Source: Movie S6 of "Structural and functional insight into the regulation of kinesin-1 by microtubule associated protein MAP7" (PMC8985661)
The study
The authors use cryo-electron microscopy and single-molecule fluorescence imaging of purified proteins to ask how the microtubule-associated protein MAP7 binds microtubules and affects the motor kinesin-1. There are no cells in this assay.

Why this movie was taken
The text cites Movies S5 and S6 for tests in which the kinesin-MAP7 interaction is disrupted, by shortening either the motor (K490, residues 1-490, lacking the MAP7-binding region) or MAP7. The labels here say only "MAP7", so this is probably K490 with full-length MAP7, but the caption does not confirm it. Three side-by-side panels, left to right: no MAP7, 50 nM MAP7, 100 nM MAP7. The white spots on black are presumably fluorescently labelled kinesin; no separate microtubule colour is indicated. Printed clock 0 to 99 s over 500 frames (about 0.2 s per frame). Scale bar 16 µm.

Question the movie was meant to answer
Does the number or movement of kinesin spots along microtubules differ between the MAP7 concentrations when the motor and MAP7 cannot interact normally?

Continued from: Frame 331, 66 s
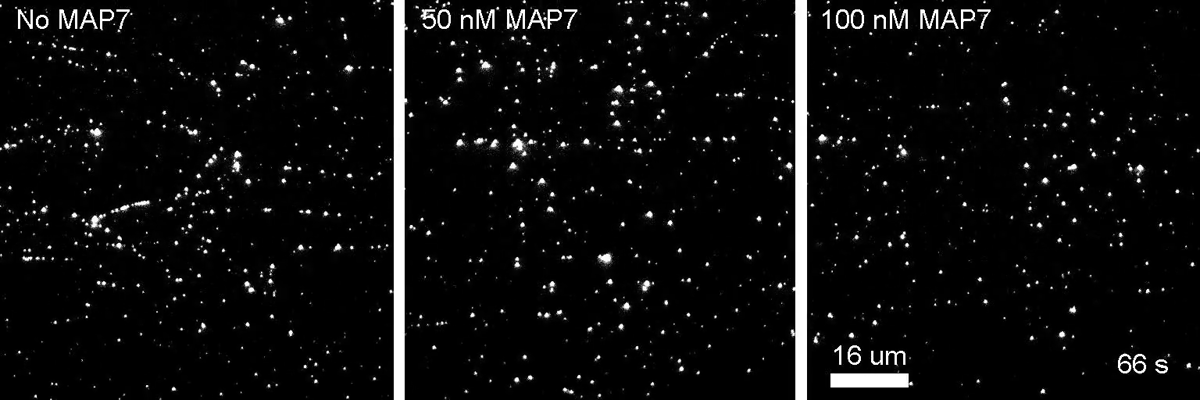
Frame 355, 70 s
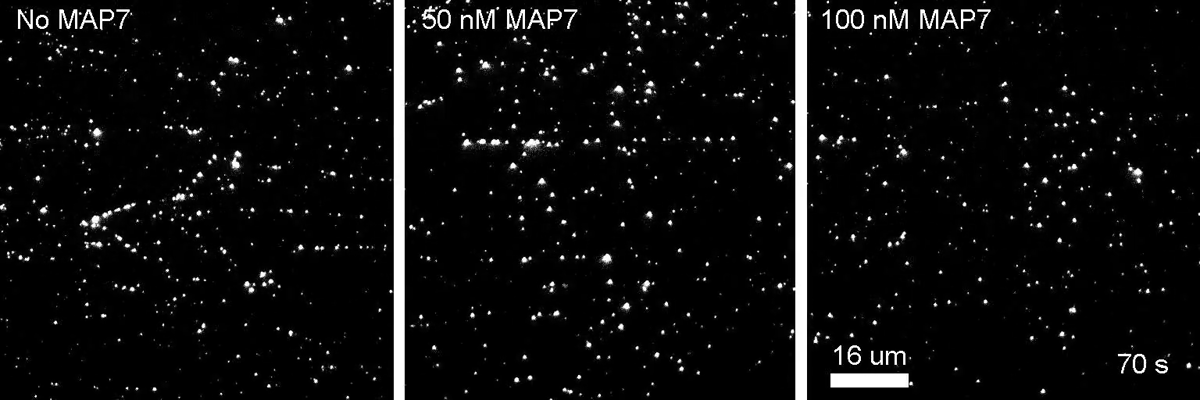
Kinesin without MAP7 is entering the bend and also leaving it. The rear of the jam on the V's upper arm advances about 3 µm in 4-5 s (0.7 µm/s) while the bend cluster stays fixed, so the line shortens. Upstream, walkers collect at a stationary group and none visibly cross the roughly 9 µm gap ahead of it, so the block has probably re-formed. On the lower arm, one bright spot walks steadily away from the bend at about 0.65 µm/s. This favours motors leaving along that arm over my slack-filament alternative. Another spot crosses beneath it in a different direction at about 0.9 µm/s, presumably on a separate microtubule.

At 50 nM MAP7, the composite cluster keeps to its reversed direction, moving about 3 µm clear of the apparent crossing (0.6 µm/s), while the trailing spots pack closer together behind it. Its unchanged pace fits a normal run on an oppositely oriented track.

At 100 nM, the right-edge walker reaches a stationary bright group and overlaps it; most bright spots remain static and rows stay sparse.

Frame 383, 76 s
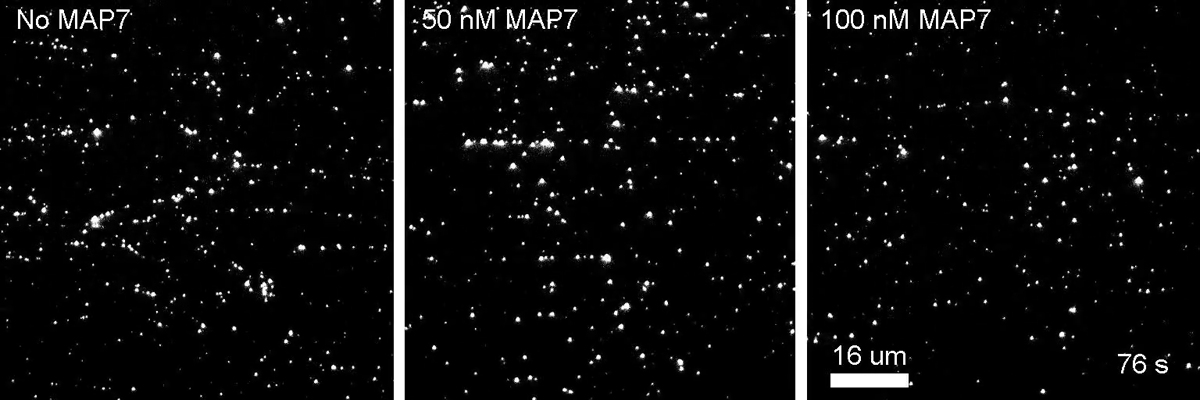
Kinesin without MAP7 is draining through the bend while motors start to leak past the block behind it. The dense jam shortens from about 8 to 3-4 µm as its rear advances at roughly 0.7 µm/s into a fixed cluster. Upstream, walkers still catch up with the nearly stationary group (0.6 µm/s), but a few spots emerge ahead of it, the foremost at about 0.8 µm/s. The block I thought had re-formed therefore slows motors rather than sealing the track. On the lower arm, bright spots continue away from the bend at about 0.55 µm/s. Farther out, other motors walk toward a cluster that folds together within a few seconds, probably on a loose filament end.

At 50 nM MAP7, the composite cluster advances about 3 µm (0.5 µm/s), while the rearmost spots behind it hardly move. A lower row fills in behind its bright end, so landing continues.

At 100 nM, a row of faint spots about 18 µm long fills in as two new spots land on a track that already carried slow walkers, so some motors land even here; most bright spots remain static.

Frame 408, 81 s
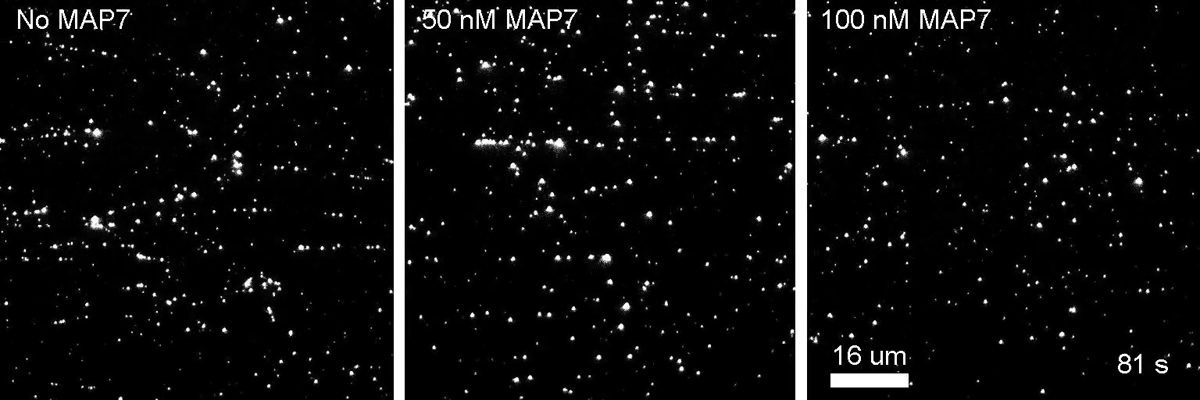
Kinesin without MAP7 finishes compacting at the bend while a new train follows. The jam collapses into one compact cluster, its rear drawing into the fixed front. Motors that leaked past the nearly stationary group on the upper arm now form a beaded line bridging most of the gap, advancing at roughly 0.5-0.9 µm/s, and a second row just below converges on the bend at a similar pace. The group itself keeps bright spots, so the block still leaks rather than clears. On the lower arm, spots draw together into a dense cluster about 2 µm farther from the bend. Farther out, the folded cluster opens into an arch with a trailing tail, again fitting a loose filament.

At 50 nM MAP7, the composite cluster advances another 2.5-3 µm (0.5-0.6 µm/s), while the motors behind it pack into a dense line and are left behind. On a slanting track about 15 µm long, two motors walk in line at about 0.6 µm/s between spots that stay fixed, so this row comes from walkers passing through.

At 100 nM, the faint row persists and most bright spots stay static.

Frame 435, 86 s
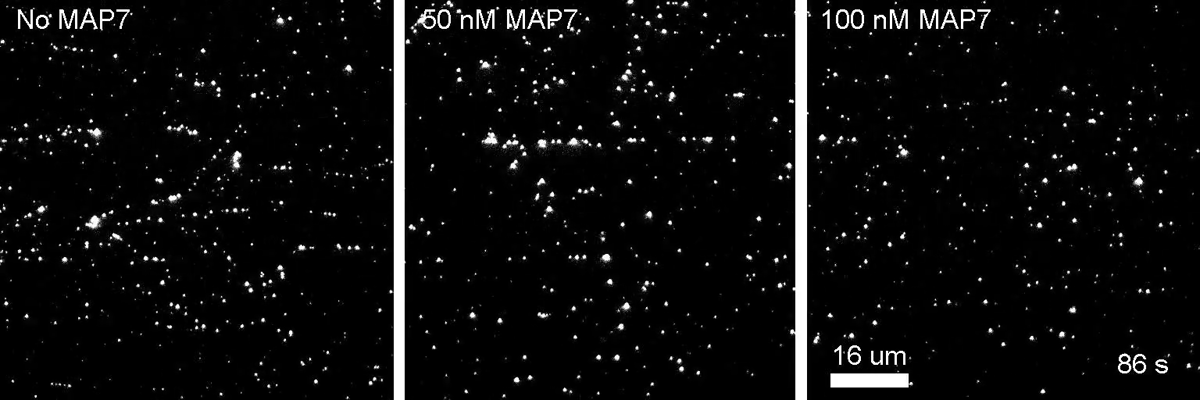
Kinesin at 50 nM MAP7 is breaking out of its composite cluster as separately stepping units. The leading bright spot advances about 3 µm in 5 s (0.6 µm/s), while the rest spreads behind it into a spaced line about 6-7 µm long. Farther back, the dense queue does the reverse: its rear closes up at about 0.35 µm/s into a compact group as a few spots move out ahead. In a lower row, one walker covers about 3 µm and merges with the stationary bright end, and two more follow at a similar pace. On the slanting track, the walkers reach and overlap a fixed pair, and a spot emerges beyond it, so immobile neighbours again do not clearly stop a run.

Without MAP7, a new bunch packs midway along the V's upper arm as motors held just upstream of the leaky group move onto it, and by the end it starts toward the bend. Farther out, the arch loses its tail and most of its spots, by detachment or filament movement.

At 100 nM, the faint row persists as a few dim spots, some still walking at about 0.3-0.45 µm/s, and one reaches the row's bright end; motors that do land there can therefore stay for many seconds. Most bright spots stay static.

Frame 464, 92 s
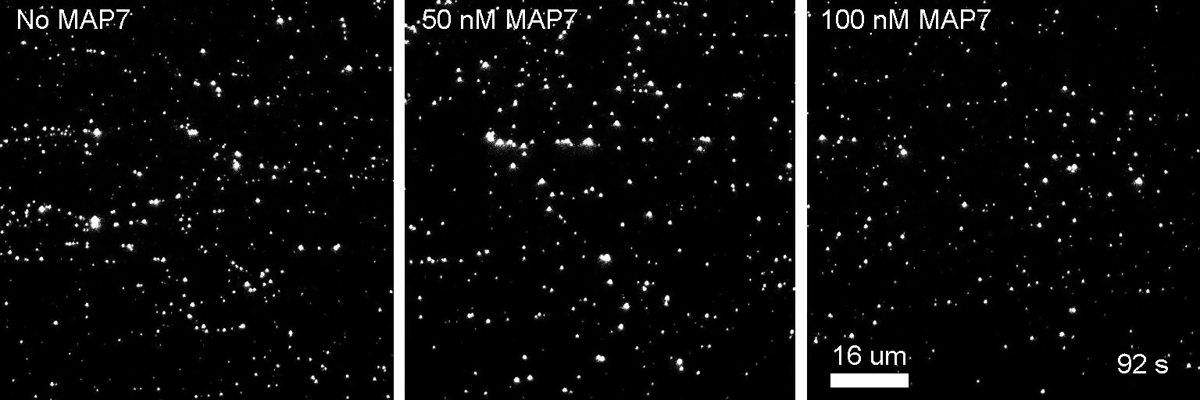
Kinesin at 50 nM MAP7 is walking both ways along the same apparent line. A bright spot at the rear of the long row's queue splits: some motors step backward at about 0.35-0.4 µm/s toward the opposite end, where a cluster thickens, while the queue's bright front advances about 2.8 µm in 6 s (0.45 µm/s). Because kinesin-1 walks only toward plus ends, this strengthens the idea of two overlapping microtubules of opposite polarity. The composite cluster's leading spot walks on at about 0.5 µm/s until it draws level with a fixed spot, and followers keep a similar pace behind it. In a lower row, the last walkers merge into the bright end.

Without MAP7, the upper-arm bunch moves off toward the bend as one compact group, about 3.3 µm in 6 s (0.6 µm/s), with a brighter single spot ahead of it at about 0.7 µm/s; the hold has let go. The bend dims as the lower-arm group walks about 3 µm farther away (0.5 µm/s), so departures probably exceed arrivals.

At 100 nM, bright spots remain static while the few dim walkers on the faint row continue.

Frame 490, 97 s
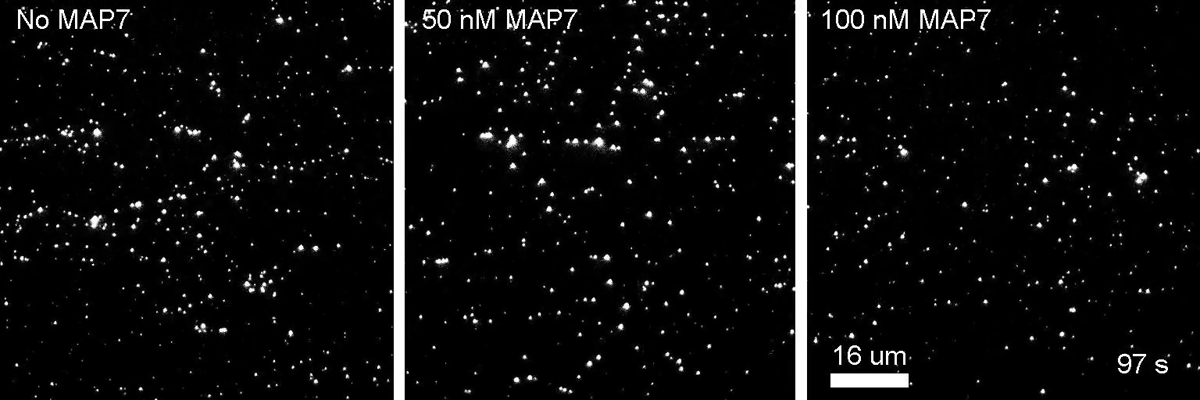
Kinesin at 50 nM MAP7 keeps stepping while its groups form and break up. The long row's leading cluster advances about 2 µm in 5 s (0.4 µm/s) and stretches into a spaced line. Behind it, part of the split queue packs into one bright spot as the other part spreads slowly the opposite way, again fitting two microtubules of opposite polarity. The bright end of a lower row loses most of its brightness within about 2 s, leaving one fixed spot; probably a cluster detached together. New spots then line up behind it.

Without MAP7, a beaded line again runs from the stationary group toward the brightest cluster, and a long row appears on the group's other side, so microtubules keep acquiring motors or settling onto the glass.

At 100 nM, one bright group rearranges and a short row appears, but most bright spots stay fixed. Overall, walkers have been both fewer and slower with MAP7: about 140, 85 and 20 in view at a time, with median run speeds near 0.76, 0.56 and 0.32 µm/s without MAP7, at 50 nM and at 100 nM. MAP7 therefore seems to impede stepping as well as landing, although unseen microtubule density prevents a firm comparison of landing.

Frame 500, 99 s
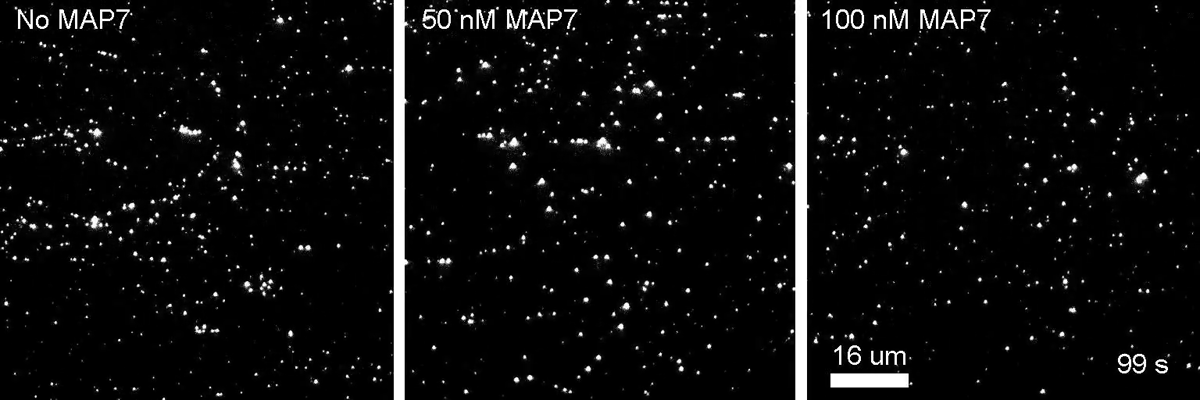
Kinesin without MAP7 is still walking in trains on the last frame, and its tracks are still moving too. The beaded line from the stationary group advances about 1.5 µm in 2 s (0.7 µm/s) toward the brightest cluster, which does not move, so motors are still queuing into it. Above that line, a short row of three spots walks in step at about 0.6-0.7 µm/s. Near the edge of the field, a slanting row drops about 2-3 µm in roughly half a second. This is too fast for stepping, so a loosely held filament probably swung.

At 50 nM MAP7, the long row's brightest spot moves about 0.8-1 µm (0.4-0.5 µm/s), within its earlier range, while the cluster at the opposite end dims and spreads as its motors separate or detach.

At 100 nM, one bright group draws together and most bright spots stay put. The slow walkers there cover only a fraction of a micrometre in 2 s, so this short interval says little about them; the sparse rows remain consistent with reduced landing, with microtubule density still unseen.

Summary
Kinesin-1 uses ATP to step toward microtubule plus ends. MAP7 binds the same lattice and can obstruct landing; in other work it recruits motors through their stalk (PMC6446838) and raises landing while modestly slowing them (PMC5902456). Without MAP7, kinesin formed rows and walked in trains throughout, mostly at 0.6-0.9 µm/s. Motors packed at the bend of a V-shaped pair of tracks by 23 s, jammed along its upper arm at 66 s, and compacted by 81 s as others left along the lower arm. Some whole rows also changed shape, so some filaments were probably loose.

At 50 nM MAP7, motors still walked, mostly at 0.4-0.65 µm/s, often as bright groups. One cluster travelled roughly 23 µm in one direction by 50 s, stalled until about 57 s, then reversed and walked about 21 µm back along the same line by 99 s at about 0.5 µm/s. Other motors used that line in both directions throughout.

At 100 nM, most bright spots stayed fixed, yet about twenty spots were walking at any time, from the first seconds to the last, mostly at 0.15-0.4 µm/s on a handful of tracks.

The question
Yes, for these three fields. About 140, 85 and 20 spots were walking at a time without MAP7, at 50 nM and at 100 nM, and median run speeds were about 0.76, 0.56 and 0.32 µm/s. The slowing appears in bright and dim spots alike, so it is not just a matter of which motors were followed. The drop in number is harder to interpret: tracks that motors visited totalled roughly 1,200, 1,100 and 300 µm, so the 100 nM field either has fewer microtubules or many that kinesin never used. Motors per visited track length fell only by about a third. This fits MAP7 obstructing motors it cannot recruit, both in landing and in stepping, but construct identity is unconfirmed, microtubules are unlabelled, fixed spots may be glass-bound, and there is one field per condition. In the companion Movie S5, 10 nM MAP7 already leaves few motors visible, so the strength of inhibition probably depends on the construct pair or conditions.

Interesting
1. Kinesin queues form, leak and drain without MAP7 (34, 66, 76-81 s). At 66 s the jam's front crept at about 0.2 µm/s while its rear kept 0.7 µm/s. Motors may be limited by how fast they leave track ends or obstacles. I am confident in queuing, but not its cause. Polarity-marked microtubules and varied motor concentration would test this.

2. At 50 nM, a bright composite cluster reverses direction (50-59 s), and a spot immobile until then starts moving the same way at 51 s. I am confident in the reversal. Transfer to an overlapping microtubule of opposite polarity is likely, since others walk both ways on that line, but sliding of a loose filament is possible. Clusters with many heads could bridge two microtubules. Labelled, polarity-marked microtubules, photobleaching step counts and fresh gel-filtered motor would distinguish these.

3. At 50 nM one walker overlaps two fixed neighbours in turn and appears beyond each (48, 53 s), slowing only from about 0.7 to 0.5 µm/s, so immobile motors need not end runs. Confidence is moderate: repeated exchange between spots is now less likely, but the fixed spots may sit on the glass or on a neighbouring microtubule. Sparse two-colour kinesin on well-separated, labelled microtubules would test bypass.

